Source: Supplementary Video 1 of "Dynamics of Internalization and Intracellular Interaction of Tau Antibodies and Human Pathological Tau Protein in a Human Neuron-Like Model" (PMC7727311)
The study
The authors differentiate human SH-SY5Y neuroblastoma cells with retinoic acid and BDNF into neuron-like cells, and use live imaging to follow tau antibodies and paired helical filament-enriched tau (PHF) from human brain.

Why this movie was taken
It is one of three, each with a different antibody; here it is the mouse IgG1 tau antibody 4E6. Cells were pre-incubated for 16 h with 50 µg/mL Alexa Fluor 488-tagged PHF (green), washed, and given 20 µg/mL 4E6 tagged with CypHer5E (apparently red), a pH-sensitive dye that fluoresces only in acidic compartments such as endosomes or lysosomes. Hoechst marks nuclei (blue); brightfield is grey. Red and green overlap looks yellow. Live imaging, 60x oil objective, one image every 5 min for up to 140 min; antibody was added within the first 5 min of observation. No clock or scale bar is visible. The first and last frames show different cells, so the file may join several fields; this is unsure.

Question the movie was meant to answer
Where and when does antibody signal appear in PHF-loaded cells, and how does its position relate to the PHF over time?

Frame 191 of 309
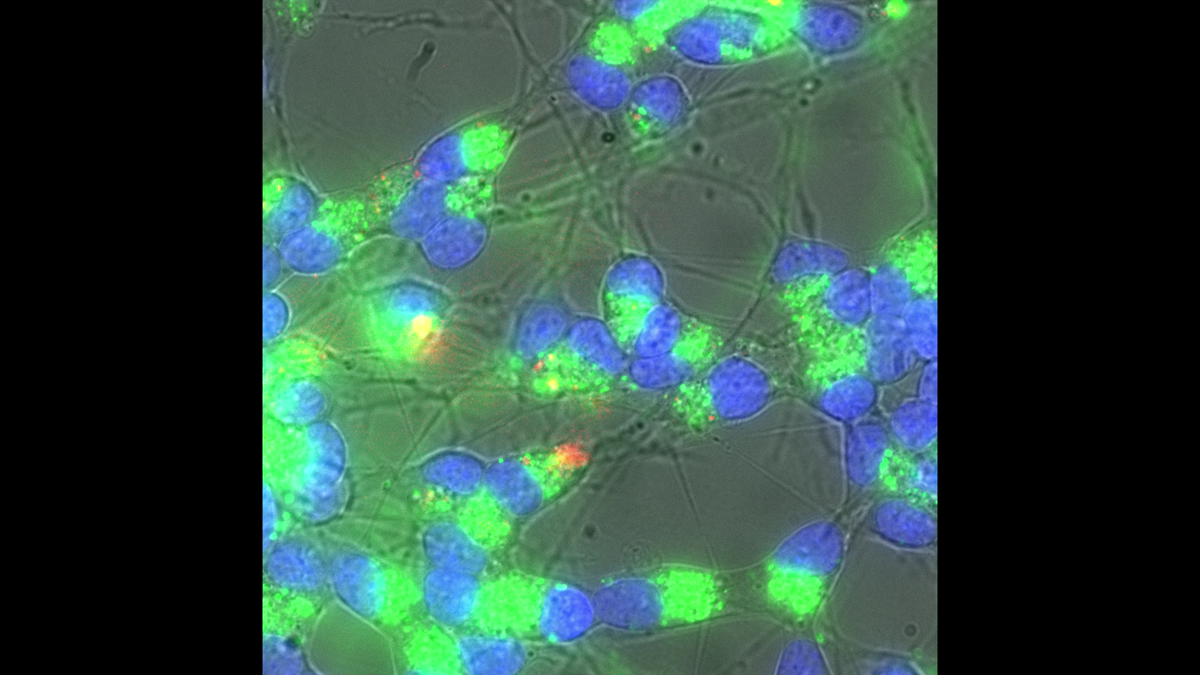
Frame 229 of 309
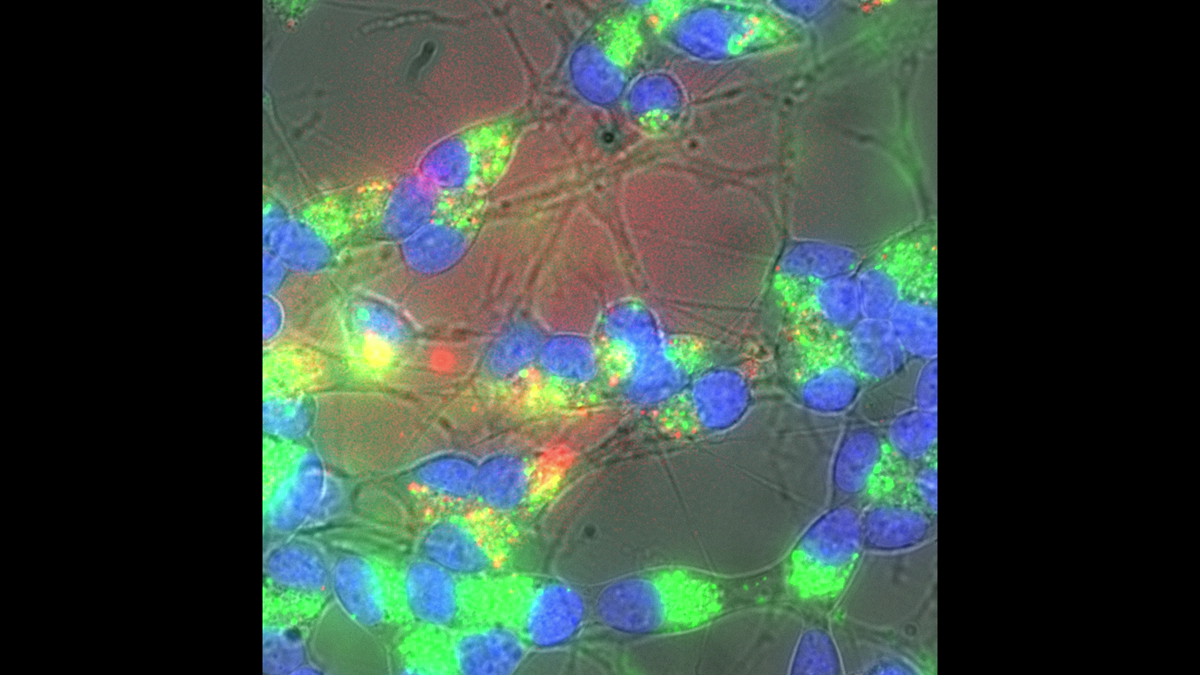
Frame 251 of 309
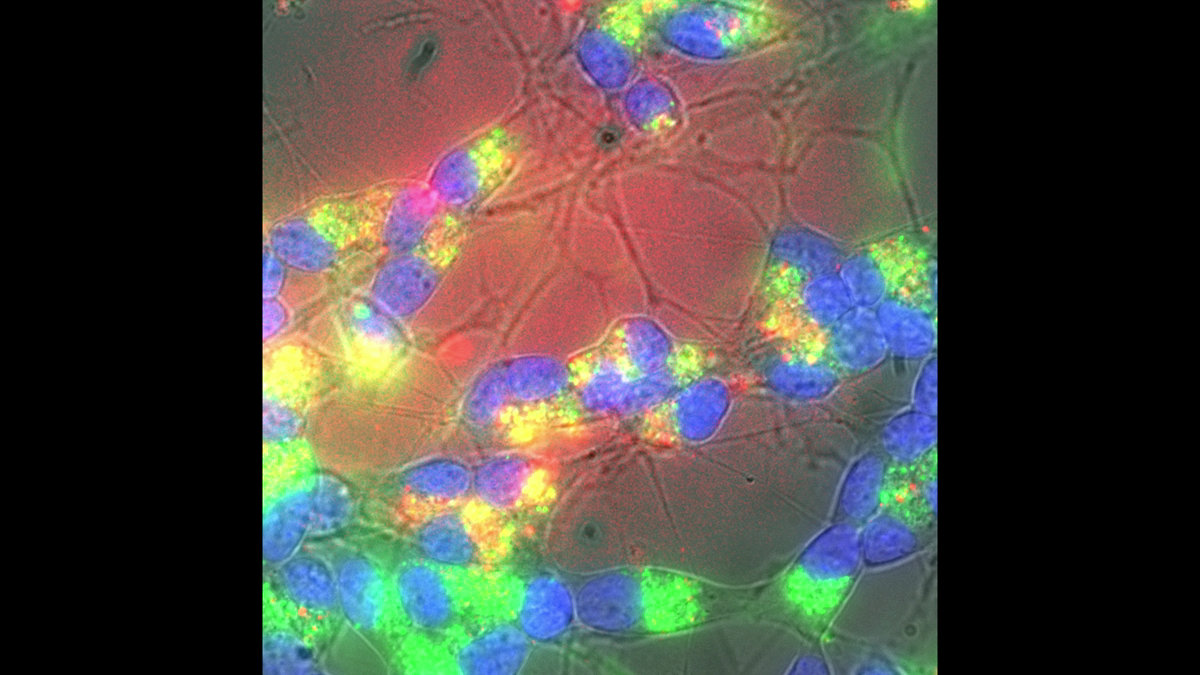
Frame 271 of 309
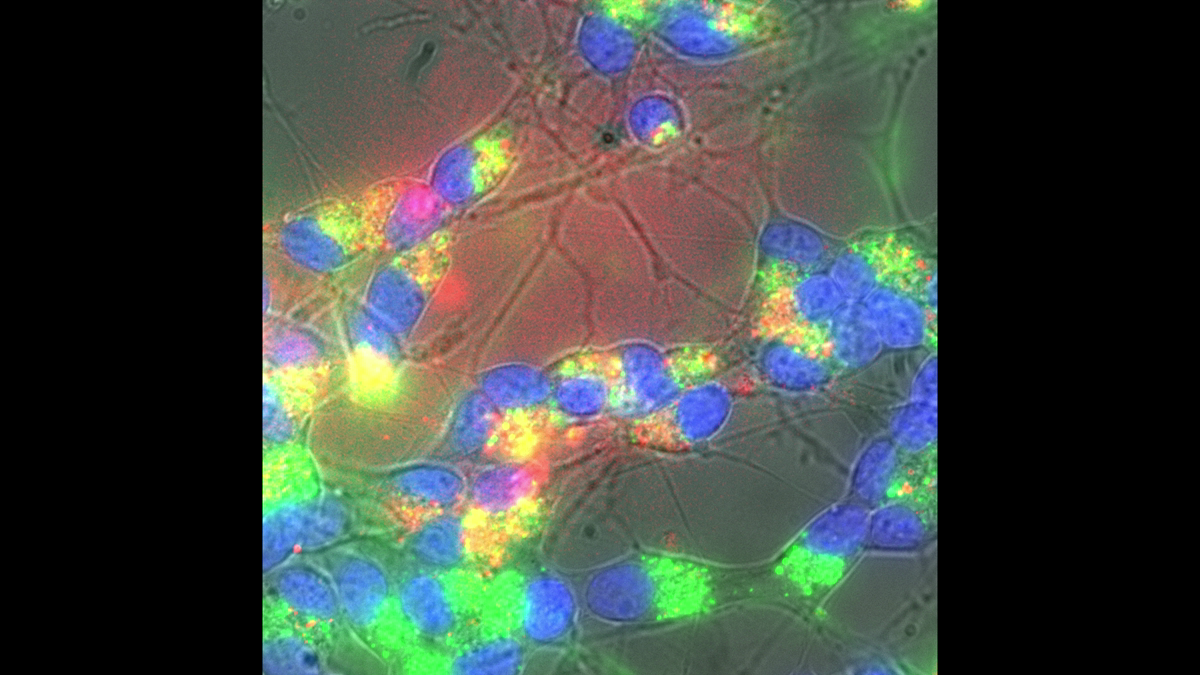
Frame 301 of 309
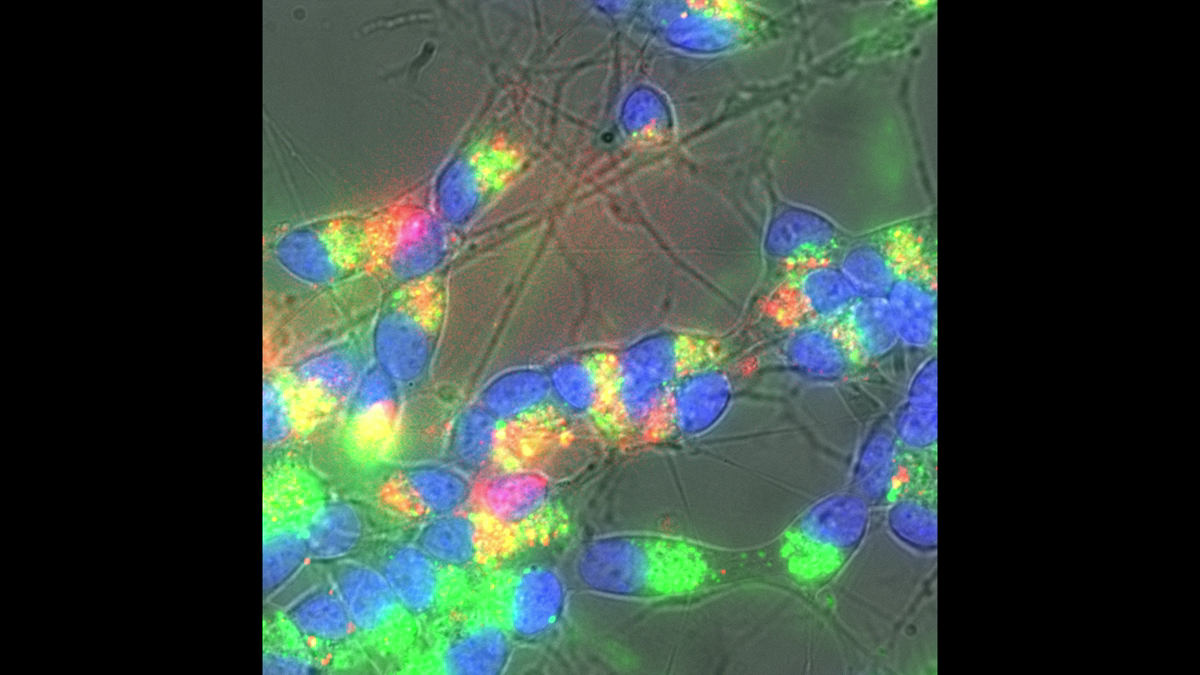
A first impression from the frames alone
Neighbouring PHF-loaded cells differ sharply in acidified 4E6. Seen: the bottom row and the large PHF mass at the left edge stay strongly PHF-positive with sparse grains, while a left-edge cell just above that mass becomes strongly positive for both labels by about frame 229. The right-hand group also becomes positive although it lies toward the edge of the background glow. Uneven illumination therefore does not easily explain everything, but the glow is weakest near the bottom row and remains a serious confound. Inference: differences in receptors, endocytic activity, acidification or antibody access between cells, or inhibition by heavy cargo.

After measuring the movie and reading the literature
Neighbouring tau-loaded cells show unequal antibody signal
In one field of tau-loaded cells, a handful of cells along the bottom show far less acid-activated 4E6 antibody signal than the rest; position in the uneven light predicts most of this, though it does not fully account for the cells just below a bright cluster.

The strongest result goes against a simple biological reading. Across 24-28 PHF-positive patches per time point, how red a patch looks follows the modelled illumination (Spearman 0.81-0.92), and the four or five dark patches all lie in the bottom row. The measured flat field, second field and raw antibody channel needed to settle the matter are not in the file.

The visible contrast is real in the display. Late in the movie 16-21 patches are red over more than 30% of their area, while the dark ones stay below 10%. The first reader's left-edge mass does not belong with them: 42-74% of it is above threshold, and at frame 265 that is close to what the neighbouring clump predicts for its position.

The red channel is floored for display, and the diffuse glow used as a flat field fades from a point left of and above centre. Floor and profile cannot be separated, so I asked how many bright patches would still look red if moved to each dark position. At the bottom-left patch, 10-18 of 21, 13-18 of 20 and 9-14 of 16 would; so those cells are probably truly lower. At the bottom-middle cell only 7-13 of 21 would at frame 265, rising later, so it is about even. At the bottom-right cell one to six would, so its darkness says nothing. Region-level tests agree, except that the middle row moved to the bottom-middle cell can be dark from light alone at the lowest floor.

The low cells are late rather than blank: bottom-left grains rise from one to about twenty between frames 215 and 285. A slower rate or later access fits this, but neither was tested. The dye reports entry and acidification together. PHF load was higher in bottom cells before red appeared, yet patch by patch the link is weak and inconsistent once light is allowed for.

The 6B2 and IgG1 movies cannot test it, because their red lies mostly off the somata. The paper's Figure 8 shows the same dark bottom row and a blue colocalization map there, but the passages read use whole-field values without comment. Figure 5, without PHF, also has one cell far ahead of its neighbours.

Unequal uptake among cultured cells is ordinary. What remains is a caution: the whole-field colocalization value averages unequal cells under uneven light.

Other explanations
1. Illumination fall-off plus display floor explains everything: about 35%. For: Spearman 0.81-0.92 with modelled light; suffices for bottom-right. Against: bottom-left transplant counts; grains at the right edge and right-lower.
2. Heavy PHF cargo slows uptake or acidification: about 8%. For: before red, green saturation .35-.54 in bottom groups against .16-.26 in three groups later red, and .22 in a fourth (frame 155). Against: patch-level red versus green saturation is weak (-0.18, -0.22, -0.40; p .36, .29, .055) and weaker still or inconsistent after allowing for illumination (-0.40, 0.01, -0.22); the heavily loaded left-edge cell is strongly red.
3. Less antibody access at the bottom (slow mixing): about 20% as a contributor, untested. For: dark patches are clustered. Against: grains reach both lower corners.
4. Receptor or endocytic differences: about 30% as a contributor, untested in this field. Figure 3 shows visibly unequal FcγR3 staining in other cells.
5. Focus: contributes in the left clump; the bottom-row granules look sharp, so unlikely there.
6. Bleaching of dye in dim cells: unlikely, since bleaching should be worst where light is strongest (inference).

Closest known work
Nearest opened: PMC7727311 (source), whose Figure 8 displays this unequal field without analysing it; new here is only the count and the illumination test.
PMC5006503 (opened in passages): same antibody, PHF first and 4E6 24 h later in primary mouse neurons, intracellular colocalization by confocal, and blocking uptake removed protection. Differs: fixed cells, and no cell-to-cell distribution of antibody in the passages read.
PMC5896171 (not opened, abstract only): entry routes of tau into human neurons, not antibody.
PMC13144616 (not opened): uneven lysosomal drug accumulation in tumours; same general kind, different cargo.
That endocytic uptake varies between cultured cells is general knowledge; my searches did not surface the classic papers, so this is recalled, not tested.

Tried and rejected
Regional regression of glow on centre glow to find the display floor: too noisy (correlation 0.26). First floored-Gaussian fit hit local minima; redone with several starts, floor still not identified, so ranges over C are given. Red minus min(green, blue): biased to about -20 where blue and green haze overlap; replaced by a fixed brightfield level, 72 in a check and 86 in a check. Left-edge mass as antibody-poor like the bottom row: rejected. PHF load as the explanation: weak and inconsistent. Bottom-right cell as evidence: dropped. My earlier estimate of 75% for a real difference was lowered after the patch count and the illumination correlation.

